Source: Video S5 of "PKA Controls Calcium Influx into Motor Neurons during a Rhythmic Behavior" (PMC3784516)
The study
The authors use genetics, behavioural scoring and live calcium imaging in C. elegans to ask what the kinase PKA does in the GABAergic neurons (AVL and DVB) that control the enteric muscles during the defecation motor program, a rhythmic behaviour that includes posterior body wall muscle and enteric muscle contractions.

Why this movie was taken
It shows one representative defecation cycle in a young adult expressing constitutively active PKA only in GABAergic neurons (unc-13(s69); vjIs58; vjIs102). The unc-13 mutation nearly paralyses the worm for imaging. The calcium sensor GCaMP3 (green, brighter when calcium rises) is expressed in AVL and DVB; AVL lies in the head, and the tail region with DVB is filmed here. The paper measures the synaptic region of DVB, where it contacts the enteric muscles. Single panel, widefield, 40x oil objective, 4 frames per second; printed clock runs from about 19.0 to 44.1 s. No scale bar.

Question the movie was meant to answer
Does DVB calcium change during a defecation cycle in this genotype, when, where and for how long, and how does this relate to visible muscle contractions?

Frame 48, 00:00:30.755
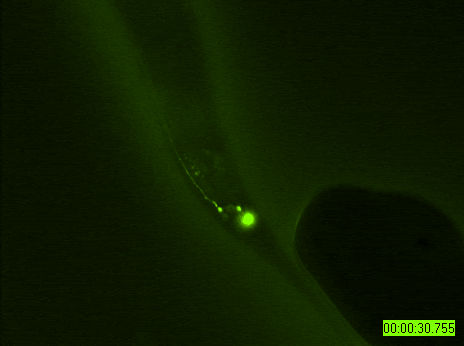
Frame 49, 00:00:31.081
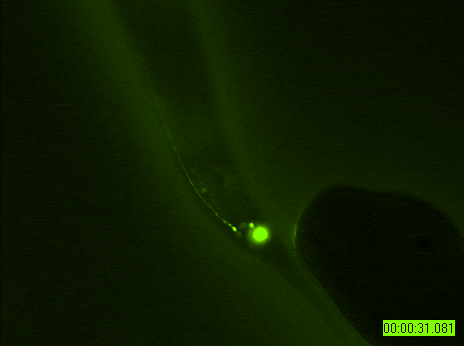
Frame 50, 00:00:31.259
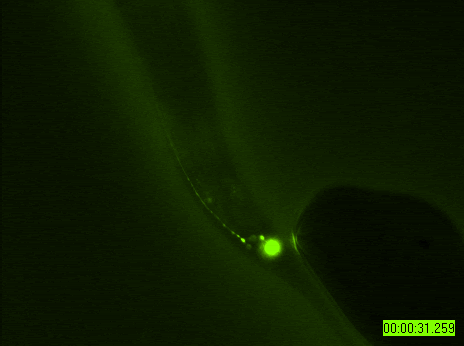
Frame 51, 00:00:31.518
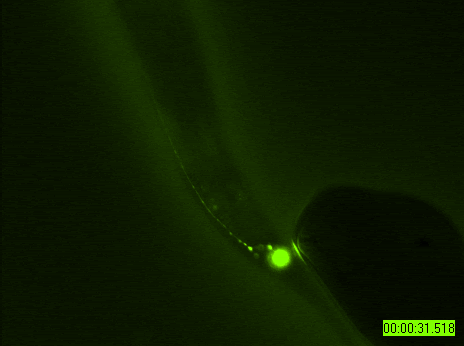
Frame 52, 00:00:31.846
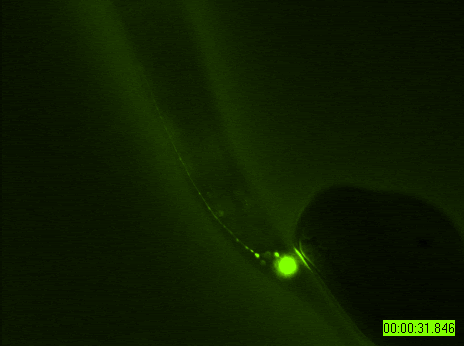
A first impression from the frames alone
Only one brief twitch accompanies several seconds of high DVB calcium. Frames: the tail jerks headward by 30.8 s and springs back by about 31.3-31.5 s, while the process stays lit until about 34 s with no second headward pull and no held shortening. Inference: muscle output follows the onset of the calcium signal rather than its duration. GABA release may depress, EXP-1 may desensitise, the enteric muscle may have its own all-or-none twitch, or a quick trigger (perhaps through AVL) may be separate from the long DVB signal. This would limit how prolonged calcium changes behaviour. A weak sustained enteric contraction that does not move the tail cannot be excluded.

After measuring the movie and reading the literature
One short gut twitch during prolonged nerve calcium
In the one filmed worm whose defecation nerve cell held high calcium for three to five seconds, the gut-emptying muscles gave a single twitch lasting about 0.7 seconds, no longer than in the one wild-type worm examined.

First, what is untested. Enteric-muscle calcium, GABA release and AVL were not recorded, and no second PKA[CA] cycle with an expulsion exists among the movies. The mechanism is therefore open, and the count is one PKA[CA] cycle against one wild-type cycle.

The enteric muscles that empty the worm gut are driven by two GABA neurons, AVL and DVB. Constitutively active PKA lengthens DVB calcium spikes; does the muscle then contract for longer or more often? Here it does neither. DVB's process brightens from frame 46-47 (30.3-30.5 s), and the rectal region pulls headward in frames 47-48 and recoils over frames 49-51. Because the body is also relaxing after the posterior contraction, I measured local shortening as the distance from DVB's soma to an autofluorescent granule. It falls from 82 to 69 px, recovers by frame 51 and stays at 83-86 px to the end. No later headward step exceeds 1.2 px.

Calcium lasts longer, by an amount that depends on region: about 5.1 s near the soma, where pixels clip, and about 3.2 s in the unclipped distal process, ending near 34 s as the first reader said. In the wild-type cycle calcium half-width is 1.3-1.4 s. Twitch widths are 0.68 s in PKA[CA] and 0.75 s in wild type. In both, shortening ends while calcium is still raised (92% and 43% of peak).

Several results limit this. The PKA[CA] twitch is shallower, and no expelled material is evident, though it is in wild type. The paper's mean durations differ less than this pair (about 4.0 against 2.5 s). About a fifth of PKA[CA] cycles had a spike without expulsion. In S6 a long ectopic spike gives no twitch, which shows that DVB calcium is not sufficient but does not test twitch length.

So the observation is confirmed. The interpretation, that output follows onset rather than duration, fits this cycle, but 'onset' as the cause is inferred. Muscle or receptor refractoriness, release depression, a brief AVL command and calcium outlasting depolarisation all remain.

The paper draws one Exp arrowhead on a long plateau without discussing it, and scores Exp by presence. Its refractory/permissive proposal addresses ectopic spikes. The nearest opened paper, PMC9120479, already calls expulsion all-or-none and shows that losing AVL's negative spike adds a second expulsion. What remains new is small: an unchanged twitch width in one pair of cycles. Measuring twitch width across the authors' 250 s recordings would test it.

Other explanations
1. AVL sets the twitch and is brief while DVB is long (0.25). FOR: AVL spikes precede DVB by 215 ms, AVL AP width about 394 ms, exp-2(lf) gives double expulsions. AGAINST: the PKA transgene acts in AVL too; AVL was not filmed. Test needed: AVL imaging with Exp in view.
2. Calcium outlasts depolarisation and release (slow clearance, GCaMP3 decay) (0.25). FOR: the paper lists reduced clearance; calcium also outlasts the twitch in wild type; the unclipped distal signal declines rather than staying flat. AGAINST: distal signal stays above half maximum for about 3 s.
3. Sustained weak contraction not visible here (0.1). AGAINST: distance stays 83-86 px. Sphincter or anal depressor activity without axial shortening is not excluded.
4. Mechanical load from the bubble or edge (under 0.05): the same tail moved about 100 px in pBoc.
5. Focus or motion artefact (under 0.05): process stays visibly lit when motion has stopped. Clipping and halo do inflate the proximal duration, and are handled by the distal measure.

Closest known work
Nearest opened: PMC9120479 (passages and a long section). It calls expulsion episodic and all-or-none; exp-2(lf), lacking the AVL negative spike, adds a second expulsion 430 ms later in about 30% of cycles. Same: output is discrete and triggered. Differs: no PKA-prolonged DVB calcium, no twitch-length measurement in what I read; it points to AVL as the limit on repeats. Source PMC3784516 (opened): same movie, long spike with one Exp mark, refractory/permissive idea. PMC10349088 (opened, passages): PKA and spike size or duration in hmc for aBoc; other cell and muscle. PMC5102579 (abstract only): LGC-46 feedback on release in cholinergic neurons. Choi et al. (INX-1) and Wang et al. 2013 (NLP-40): citations only, not read. Left as new: a same-metric comparison showing twitch width unchanged with longer DVB calcium, in one pair of cycles.

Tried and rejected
Whole-soma displacement as the test of held shortening: confounded by post-pBoc relaxation; replaced by soma-to-granule distance. Soma brightness: saturated. Proximal process alone: clipped, so the unclipped distal process was added, which shortened the calcium duration from 5.1 to about 3.2 s and restored the first reader's 34 s. 'Roughly triples' calcium duration: withdrawn; the ratio here is about 2.2-4 depending on region, and 1.6 in the paper's means. Search for ejecta in the main movie: none evident. S3 and S2 trackers unreliable, not used. The wild-type ROI also rises during pBoc as granules crowd in, so only the sharp f42 rise onward was used; it is clipped in f42-45. Wild-type calcium-to-twitch delay of about 0.65 s against 0.25 s or less in PKA[CA]: n=1 each, not pursued.

